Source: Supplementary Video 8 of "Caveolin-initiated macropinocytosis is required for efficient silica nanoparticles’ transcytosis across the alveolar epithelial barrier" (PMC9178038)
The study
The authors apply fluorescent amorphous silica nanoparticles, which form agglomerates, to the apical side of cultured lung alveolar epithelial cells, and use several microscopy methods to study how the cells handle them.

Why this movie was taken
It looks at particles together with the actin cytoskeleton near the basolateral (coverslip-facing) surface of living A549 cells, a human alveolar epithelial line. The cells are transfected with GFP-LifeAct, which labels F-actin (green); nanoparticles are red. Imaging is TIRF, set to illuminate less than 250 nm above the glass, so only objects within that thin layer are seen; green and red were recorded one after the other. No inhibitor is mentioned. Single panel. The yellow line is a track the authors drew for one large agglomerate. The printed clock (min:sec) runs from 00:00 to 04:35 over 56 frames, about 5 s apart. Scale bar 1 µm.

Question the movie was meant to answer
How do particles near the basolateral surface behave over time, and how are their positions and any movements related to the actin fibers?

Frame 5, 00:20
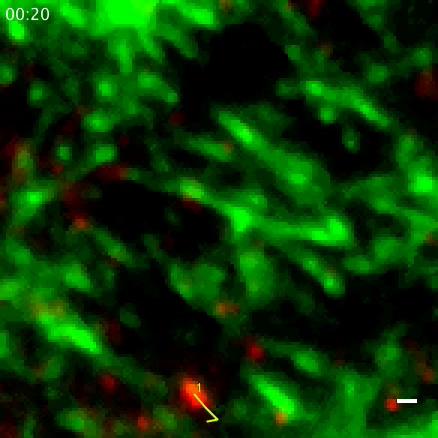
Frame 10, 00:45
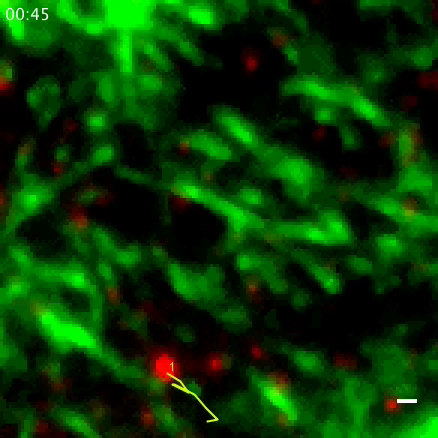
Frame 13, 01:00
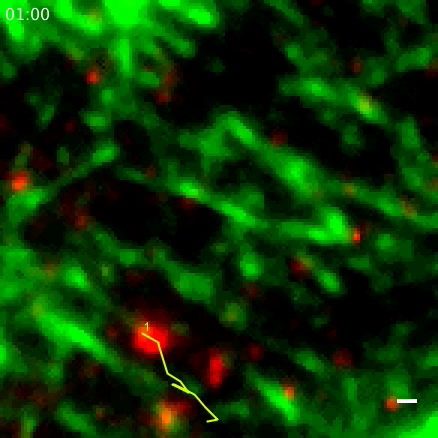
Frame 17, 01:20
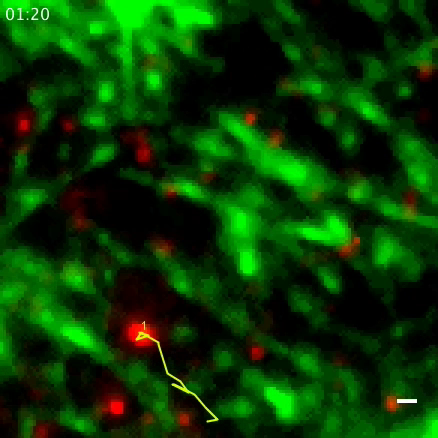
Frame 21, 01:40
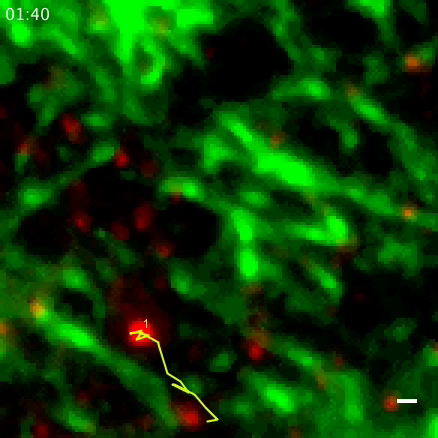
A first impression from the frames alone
The agglomerate dims when it overlaps F-actin and is bright in actin-poor space: cortical actin may set its height. Seen: at 00:20–00:35 it overlaps a small actin patch, stalls and dims, then brightens on entering the gap. In the gap it stays bright for about two minutes. At 03:10–03:20 it enters fibre flank and diffuse F-actin, then dims to haze and stops by 03:30. The notes describe each episode but do not link them. Known: cortical actin can act as a barrier to organelles reaching the plasma membrane. Inference: dense cortex may keep a micron-sized cargo away from the membrane, so actin-poor gaps act as windows to the basal surface; this would also make TIRF under-detect cargo above fibres. Two dimming episodes in one agglomerate are few, and its fastest run began as it neared actin.

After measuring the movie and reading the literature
Particle clump's brightness does not track actin
One clump of silica particles under a lung cell dims twice in the thin lit layer, both times where actin is present, but it is also fully bright beside actin and when first on it, so this movie does not show that actin lifts it away from the glass.

The first reader proposed that a large silica agglomerate dims over F-actin and shines in actin-poor gaps, so that dense cortex would keep it away from the basal membrane. The direct test, height by widefield or several TIRF angles, cannot be made here. One clump in one movie carries the idea.

Its two dimmings are real. It loses about half its red signal by frame 7 and recovers by frame 13, then drops at frames 42-43 and never regains its earlier level. The field does not drift, and a static spot holds its brightness at the first dip. Both dimmings happen where actin is present.

The rule still does not hold. In 9 of 9 frames beside a fibre (27-35) the clump was as bright as in the empty gap (175 against 158), though little actin lay directly under it. At frame 41 it was on actin and fully bright, and the large fall began a frame later. As the green beneath it declined toward frame 52, the brightness only partly returned. Correlation with green under the spot is strong (rho -0.64), but falls to -0.11 without the two episodes, and green taken at the same places at the wrong times is as negative. The clump was dim in two places that contain actin; an effect of actin at that moment is not shown.

Other particles mostly disagree with the rule. Brightness was unrelated to local actin in 2,046 detections, in 28 linked tracks and at 88 disappearances; an injected 45% dimming was just detectable. One result leans the other way: the brightest spots were scarcer over the densest actin in all 12 settings, for example 49 of 438 against 268 of 1,608. No setting exceeded the spatial null (p 0.10-0.40), and green from other times gave similar ratios. An effect limited to large cargo therefore stays possible, at about one in ten.

In movie S6, with no actin label, one compartment falls from 210 to 60 and returns within 30 s. The authors ascribe such changes to immersion in the light sheet. They do not plot brightness against actin, and Fig. 6 I-K shows only bright moments. Bobbing or turning in the sheet is the simplest reading, but it is inferred, and a second spot behind the clump at frame 43 leaves break-up open.

Actin-poor windows for fusion are known from PC12 cells (PMC3237607). This movie does not add a supported case.

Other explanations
1. Actin directly beneath large cargo sets its height (about 13%). FOR: 2 of 2 dimmings have raised core green; core rho -0.64; bright spots scarcer over dense actin (12 of 12 settings, none significant). AGAINST: f41 bright on actin; little recovery as green falls in f47-52; place-matched time-shifted green equally negative; no relation in 28 tracks or 88 disappearances.
2. Part of episode 2 is break-up, release or exchange of the object (about 12%). FOR: a separate spot appears behind it at f43-44; red does not regain its former level. AGAINST: a diffuse spot persists and brightens at f46 and f50. Needs widefield.
3. Rotation or uneven illumination of an irregular agglomerate (about 7%). FOR: S6 legend describes linked globes that rotate. AGAINST: nothing direct.
4. Channel, overlay, saturation, focus or bleaching artefact (about 3%). FOR: saturation and track overlay do distort amplitudes; slight green suppression under the brightest red is possible. AGAINST: crosstalk test null overall, steady static spot at f7, wings agree.

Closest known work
PMC3237607 (opened, passages) is the nearest: TIRF of PC12 cells with labelled beta-actin; fusion occurs between sites of actin enrichment, and after latrunculin fusion appears at sites previously blocked. Same: actin-poor windows to the membrane. Differs: small secretory vesicles and fusion sites, not the brightness of one travelling large cargo in A549. PMC3800816 (opened, passages): review of cortical actin as barrier and gateway in neurosecretion. Abstracts only: PMC10641669 (actin-barrier model tested in beta cells), PMC4595625 (two-wavelength TIRF height method), PMC6768543 (silica transcytosis in mouse lung). Source: PMC9178038. Left as new: only the idea that actin sets the height of large nanoparticle cargo, which this movie does not establish.

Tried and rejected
Ring, near-ring, disk and core green; sub-ranges; lags -5 to +5 frames (ring reaches -0.49 when red follows green by 5 frames, but both series drift late); frame differences (core -0.27, ring +0.17); circular and place-matched time shifts; leaving out each episode (core -0.56 without the first, -0.36 without the second). Population spots, linked tracks, disappearances, injected positive control; bright-spot share over dense actin, 12 settings. Persistent-site apertures gave positive red-green rho in 9 of 13, not used because presence and spread are mixed. The automatic S6 linker swapped objects in the right-hand pair; a fixed box on the left one was used. Track after f52 rejected: identity uncertain, and red is low there with core green near 1.

